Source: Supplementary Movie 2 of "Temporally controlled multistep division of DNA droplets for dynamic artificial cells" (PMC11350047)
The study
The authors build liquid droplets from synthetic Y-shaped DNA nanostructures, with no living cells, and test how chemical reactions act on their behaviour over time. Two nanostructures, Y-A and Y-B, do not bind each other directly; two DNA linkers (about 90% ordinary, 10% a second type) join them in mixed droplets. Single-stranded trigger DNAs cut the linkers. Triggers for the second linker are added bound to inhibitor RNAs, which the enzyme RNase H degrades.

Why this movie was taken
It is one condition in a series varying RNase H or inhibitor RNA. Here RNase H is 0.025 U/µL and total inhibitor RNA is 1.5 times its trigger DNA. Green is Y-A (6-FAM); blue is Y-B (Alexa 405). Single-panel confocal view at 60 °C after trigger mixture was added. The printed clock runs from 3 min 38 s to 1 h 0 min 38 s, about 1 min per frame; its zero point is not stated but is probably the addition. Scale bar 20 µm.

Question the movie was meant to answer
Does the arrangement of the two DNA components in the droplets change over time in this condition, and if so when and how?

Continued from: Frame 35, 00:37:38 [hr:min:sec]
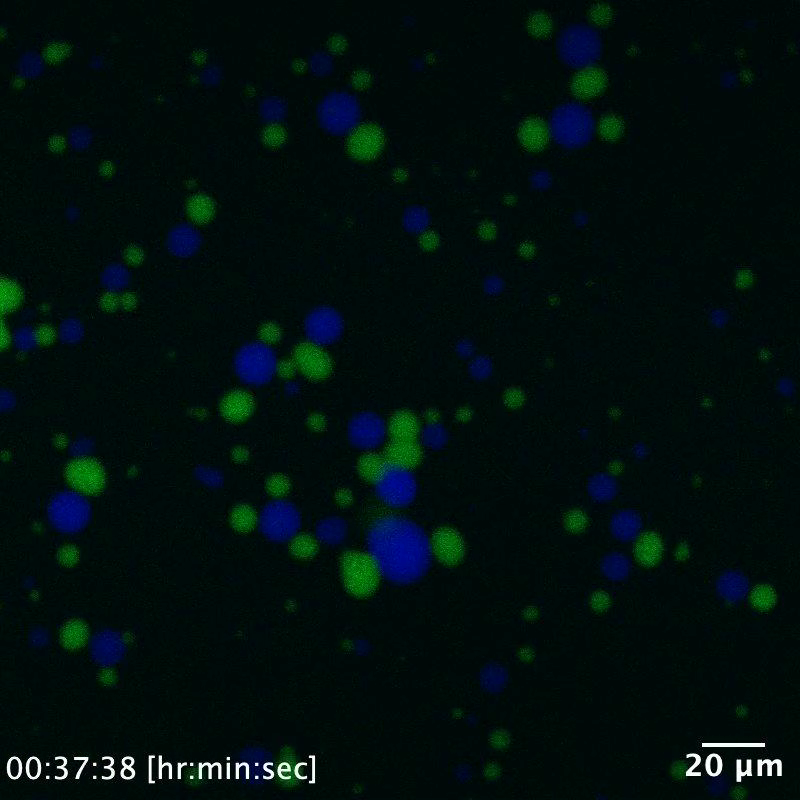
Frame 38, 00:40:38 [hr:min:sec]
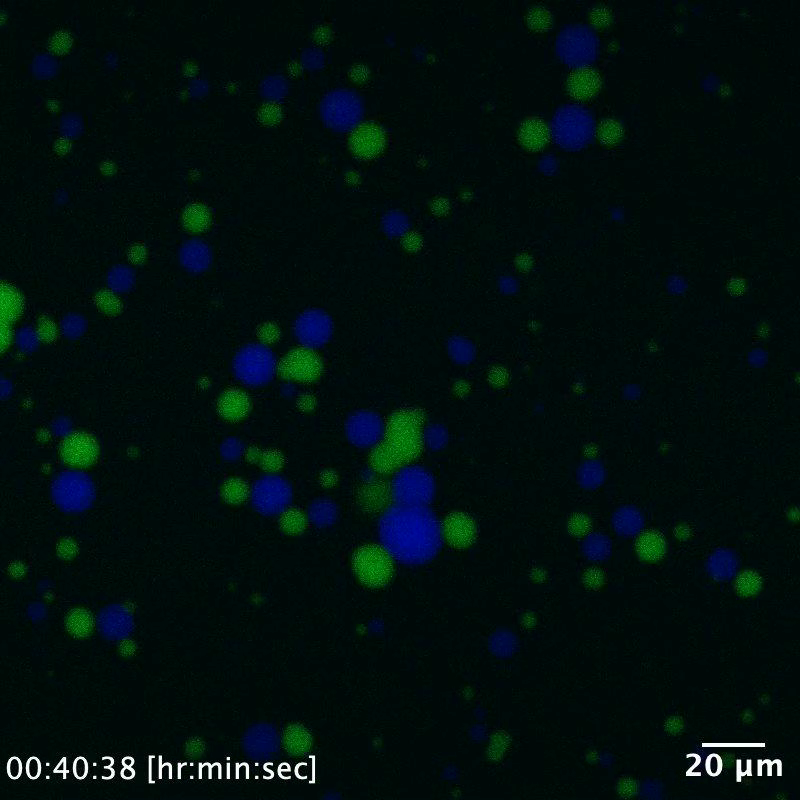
The DNA droplets have now resolved into essentially pure Y-A and pure Y-B bodies, and coalescence within each type is the main activity left. The last patchy droplet loses its overlap as its Y-B sphere slides clear of the Y-A lobes. Those lobes flow into one elongated Y-A body, while the Y-B sphere is pressed against the largest Y-B droplet and appears to be starting a neck. The blurred Y-A beside them sharpens into a rounded droplet, supporting the idea that this material had been out of focus rather than drained away.

Small droplets fuse the same way: a Y-B pair right of centre joins and becomes nearly round within about two minutes, and several Y-A pairs merge. Larger Y-A unions relax more slowly, as expected for a viscous liquid.

Unlike neighbours, such as the upper-right chain, stay round and unmixed but often in contact. Slow diffusion does not explain this well: pairs starting 2-8 µm apart typically change spacing by about 3 µm in these three minutes, while only 1 of 21 touching Y-A/Y-B pairs opens by more than 1.5 µm. A few surviving bridges or a weak attraction between the surfaces probably holds them.

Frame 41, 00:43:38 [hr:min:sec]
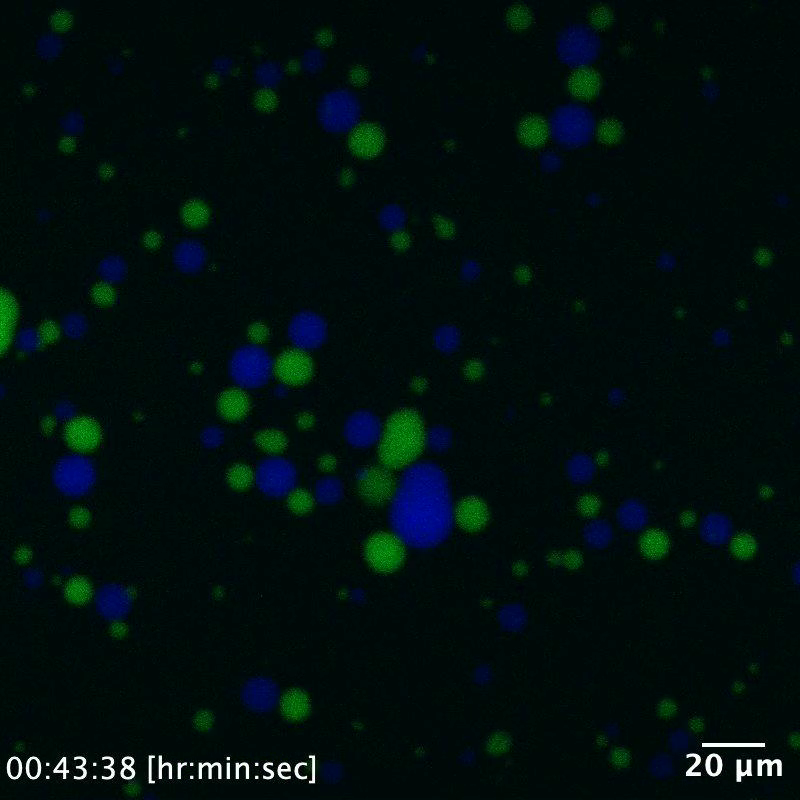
The DNA system has passed from separating to consolidating: each phase now minimises its surface by fusing with its own kind. The Y-B neck suspected at 40 min 38 s was a real fusion, since the two large Y-B bodies have become one smooth pear. The neighbouring Y-A body shortens to an oval, and a smaller pear-shaped Y-A droplet rounds into a sphere.

Y-B appears to flow more readily than Y-A. A small Y-A pair, far smaller than the merging Y-B bodies, is still oval after about three minutes, although smaller droplets should relax sooner. Y-A is therefore probably more viscous, or has lower surface tension, perhaps because its arm ends bind more strongly.

Unlike phases remain unmixed where they touch. In the upper-right chain, one outer Y-A droplet moves about 6 µm farther from its Y-B neighbour, arguing against a surviving bridge there. Nothing suggests a new cutting step.

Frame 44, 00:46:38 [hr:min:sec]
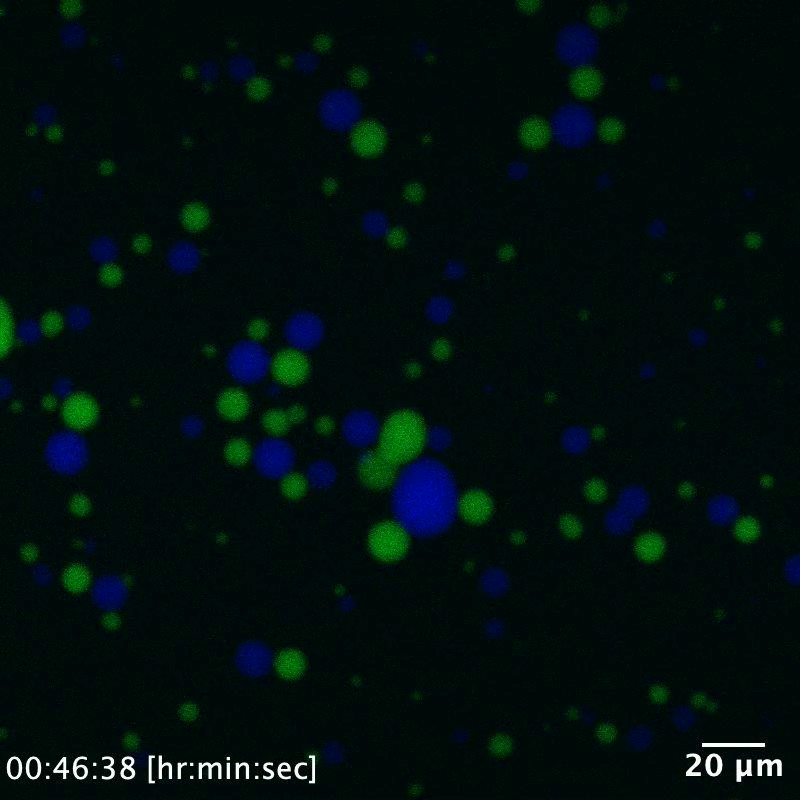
The DNA system continues to consolidate within each phase, and surface tension pulls the merged bodies towards spheres. The largest Y-B droplet relaxes from a pear to a broad egg, and the Y-A body beside it also becomes rounder. The dimmer Y-A droplet moves against that body; their brightness still differs at the join, so they may be overlapping at different depths rather than fully fused.

New encounters follow the same rule: on the right, a small Y-A pair merges into one compact droplet, while two Y-B droplets meet and form a dumbbell by 46 min 38 s. That Y-A pair, only about 8 µm across, is still slightly oval (aspect ratio about 1.3) two minutes after its dumbbell stage, whereas a Y-B pair of similar size earlier took about one minute. This again suggests that Y-A relaxes more slowly.

Unlike neighbours still do not mix. Near the lower edge, one Y-A/Y-B pair travels about 11 µm together. Shared local flow could carry both, but across the field only 2 of 24 touching unlike pairs open by more than 1.5 µm in this interval, against 8 of 22 pairs starting 2-8 µm apart. A few surviving bridges or weak adhesion therefore remain likely. No new cutting step is evident.

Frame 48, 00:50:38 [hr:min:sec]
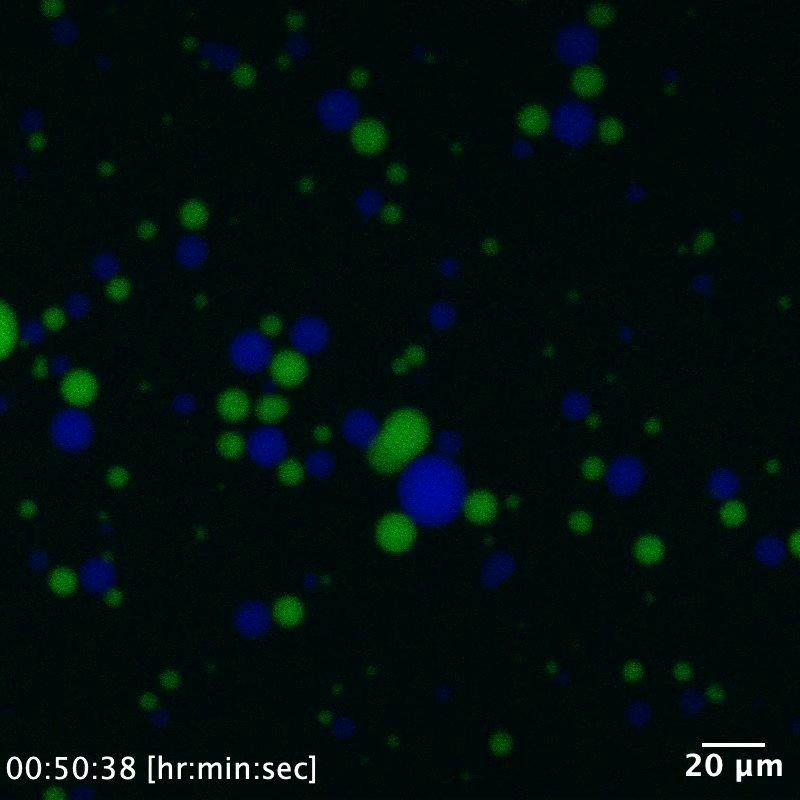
The DNA system is still consolidating: each phase fuses with its own kind while Y-A and Y-B keep separate bodies. The dimmer Y-A droplet, left uncertain at 46 min 38 s, does fuse with its larger Y-A neighbour, since their join smooths into one bean-shaped body. The largest Y-B droplet relaxes from an egg to nearly a sphere, and the right-hand Y-B dumbbell becomes round within four minutes. Other Y-B pairs also join and are still elongated, including one below the largest droplet. A smaller Y-A pair left of centre remains slightly oval three minutes after joining, so Y-A may relax somewhat more slowly, though not dramatically.

Several unlike neighbours still move together. The Y-A/Y-B pair near the lower edge shifts another 12-17 µm while keeping its spacing, and other pairs turn or drift without separating. A few linkers or weak surface attraction may remain, although nearby droplets drift in a similar direction. The bridging is evidently too weak to remix the phases, and no new cutting step is apparent.

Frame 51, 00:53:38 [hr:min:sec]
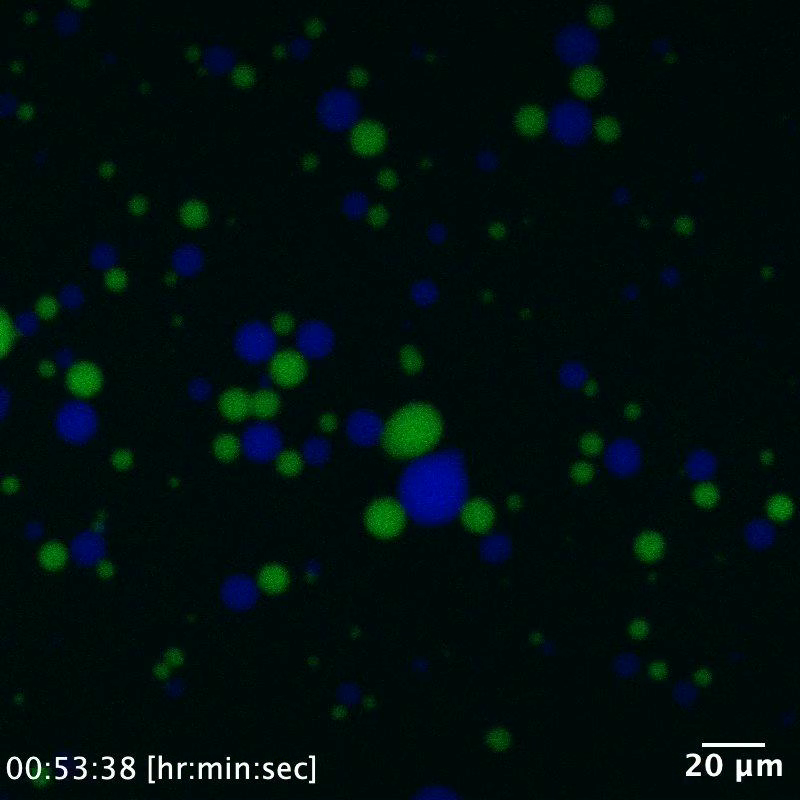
The DNA system is still consolidating, with each phase fusing only with its own kind. The large Y-A bean shortens to a broad egg within three minutes as surface tension pulls it towards a sphere. Beside it, the largest Y-B droplet takes up a small Y-B neighbour, which touches it by 51 to 52 min and remains as a blunt corner still flowing in. A small Y-A pair above them joins and shortens to an oval, and two Y-A droplets in the left-centre cluster meet and form a dumbbell. The bonds within both phases evidently remain intact and dynamic.

The Y-A/Y-B pair near the lower edge travels about another 10 µm with its spacing kept. Lone droplets nearby drift a similar way, so flow carries the pair, but flow alone does not explain the constant spacing. None of 27 touching unlike pairs opens by more than 1.5 µm in these three minutes, whereas 7 of 18 pairs starting 2-8 µm apart do. Weak adhesion or a few remaining bridges probably hold the contacts. Left of centre, an unlike pair whose gap was already open fluctuates by about 3 µm, so it is not firmly held. Unlike droplets that touch stay unmixed, and no new cutting step is apparent.

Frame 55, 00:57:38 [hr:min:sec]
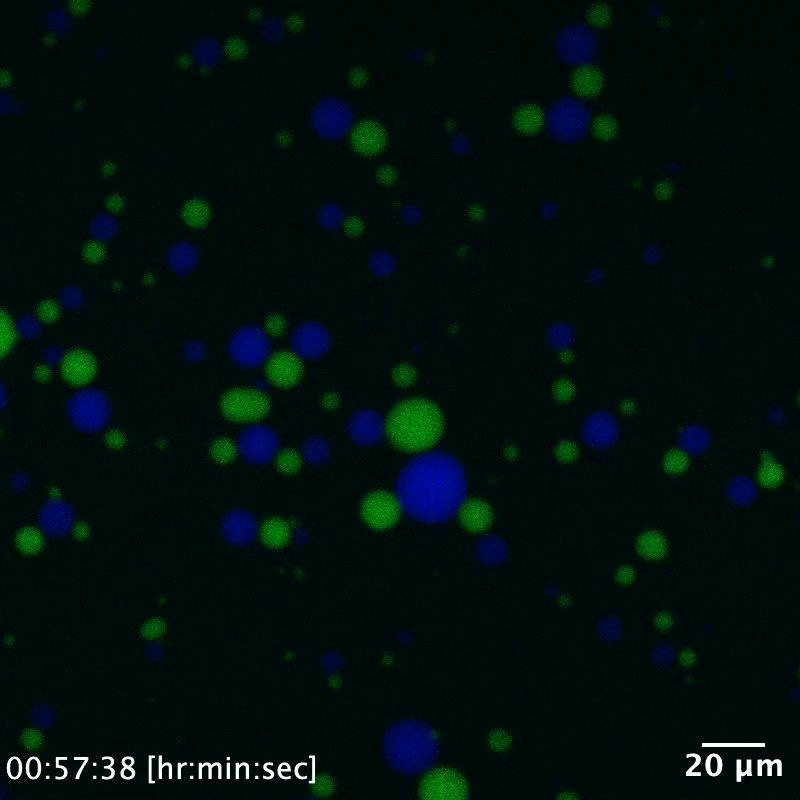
The DNA system continues to consolidate: each phase fuses with itself and relaxes towards spheres. The largest Y-B droplet fully absorbs its small neighbour, losing the blunt corner, and the large Y-A egg beside it becomes almost round. In the left-centre cluster, the Y-A dumbbell's neck fills within about two to three minutes, but it is still a capsule at 57 min 38 s. The right-hand Y-B dumbbell became round over a similar interval, which again suggests that Y-A relaxes somewhat more slowly. A small Y-A pair at lower left merges, and another at the right edge starts to join.

On the right, one Y-A droplet moves about 6 µm farther from its Y-B neighbour while another keeps its distance, so any surviving bridges do not hold every pair. At upper left, a Y-B droplet drifts up beside a second Y-A droplet without mixing. A large Y-B droplet drifting in at the lower edge is also nearly pure and separate from its Y-A neighbour, so demixing extends beyond the original field. No new cutting step is apparent.

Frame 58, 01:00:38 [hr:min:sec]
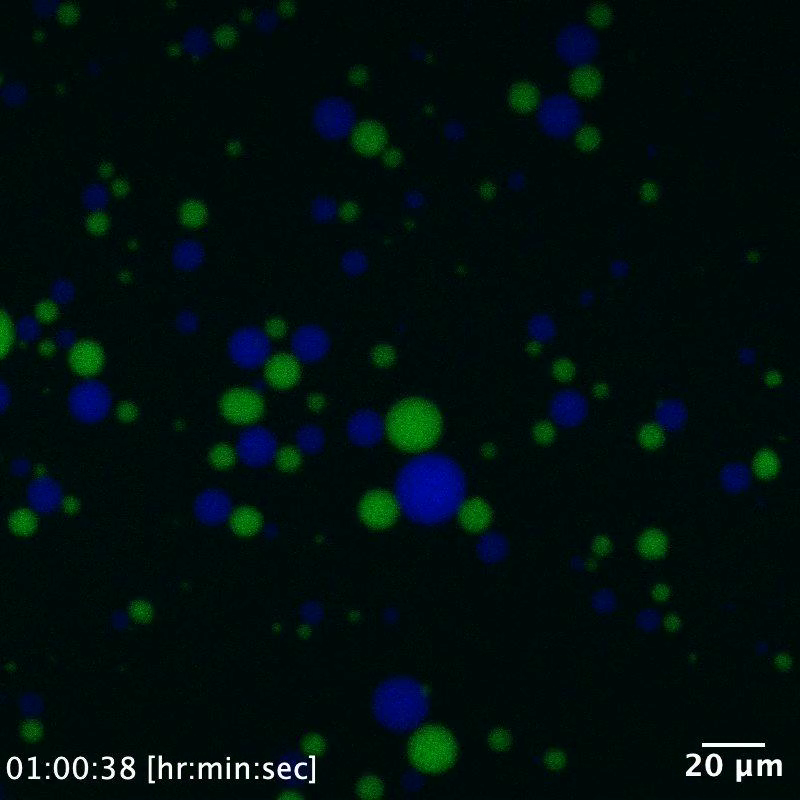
The DNA system ends the movie with Y-A and Y-B in separate bodies, still coarsening slowly within each phase. The left-centre Y-A capsule shortens but remains oval about six minutes after joining began, consistent with slower Y-A relaxation. The joining Y-A pair at the right edge becomes a single oval, so Y-A's own bonds remain dynamic.

Many unlike contacts are weakly held. In the upper-right chain, the two outer Y-A droplets swing about 25-30° in the same sense around their Y-B neighbour with unchanged spacing, and a tiny Y-A speck travels about 14 µm fixed to the lower-edge Y-B rim. None of 27 touching unlike pairs opens by more than 1.5 µm in this interval, so flow alone is unlikely; residual linker or weak adhesion could explain it.

Overall, droplets were mixed initially, patchy from about 7 min, released their first lobes at about 24-26 min and were largely resolved into pure bodies by 40 min, though about two thirds of the Y-A area still lies against Y-B. This timing fits delayed minority-linker cutting, but only the other RNase H and inhibitor conditions can test that cause.

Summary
These droplets are liquid networks of synthetic DNA. Y-A and Y-B each bind their own kind, and linkers are needed to hold the two together. At 3 min 38 s the two components overlapped throughout each droplet. From about 5 min, clearly by 7-8 min, they separated into patches inside droplets that stayed whole, probably because unmasked triggers had cut much of the majority linker while the protected minority linker still bridged the phases. Patches coarsened until about 20 min, and by 23 min 38 s many small droplets were Y-B cores carrying Y-A lobes on narrow necks. The first tiny lobes came off at about 24-26 min and many clusters opened at 27-29 min; large droplets followed at about 30-40 min. This fits RNase H gradually removing inhibitor RNA and releasing triggers against the minority linker, although no reaction is visible. After about 40 min, like droplets kept fusing and rounding while unlike droplets stayed unmixed, so same-type bonds survived linker cutting. Many unlike droplets nevertheless stayed in contact.

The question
Yes, the arrangement changes, in two stages. Mixed droplets (3 min 38 s) become patchy but joined by about 7-8 min, and the attached state lasts until lobes detach from about 24-26 min. Separation spreads at 27-29 min, and pure bodies are largely complete by 37-40 min. The frames at 8 min 38 s, 23 min 38 s, 29 min 38 s and 40 min 38 s show this best. Detachment is only partial: from about 34 min to the end, roughly two thirds of the Y-A area still lies within 1 µm of Y-B, against about a quarter by chance. Onset also depends on droplet size. Linker, inhibitor and RNase H are unseen, but the companion movies support the cause. The Y-A overlap on Y-B falls to half at about 24 min here, 45 min with half the RNase H and 15 min with double; at this RNase H it takes about 15 min with 1.0-fold inhibitor and 31 min with 2.0-fold. Patching starts within a narrower window (about 8-14 min by one measure). RNase H and inhibitor therefore mainly set the length of the attached stage, with one movie per condition.

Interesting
1. Small droplets simplify and release lobes several minutes before large ones. Smaller contacts hold fewer bridges, and patches merge over shorter distances; slow trigger entry could add delay. The trend is fairly sure, its cause is not. Test: measure release time against diameter, with labelled trigger to follow penetration.

2. Y-A usually forms the outer lobes and Y-B the core, with Y-A patches at the rim early, and the companion movies show the same. Merged Y-A droplets also round up roughly 1.5 times more slowly for their size than Y-B. Fusion time scales with viscosity over surface tension, and in related Y-shaped DNA droplets the arm-end design changes mainly surface tension (PMC10044877), so lower Y-A surface tension could explain both. Cutting from the surface inward is another possibility for the early rim patches. The pattern is clear; the explanation is a guess. Test: swap the arm-end sequences and fluorophores, and measure surface tensions.

3. Touching Y-A/Y-B neighbours stay together late. After 40 min only about 5% of touching pairs opened by more than 1.5 µm in five minutes, against about half of similarly sized pairs that began with a gap, although some touching droplets slid around each other. Shared flow and slow diffusion do not explain this, so residual linker or weak adhesion is likely; which one is unknown. Test: label the minority linker, add excess free trigger, and compare pair motion with linker-free droplets.

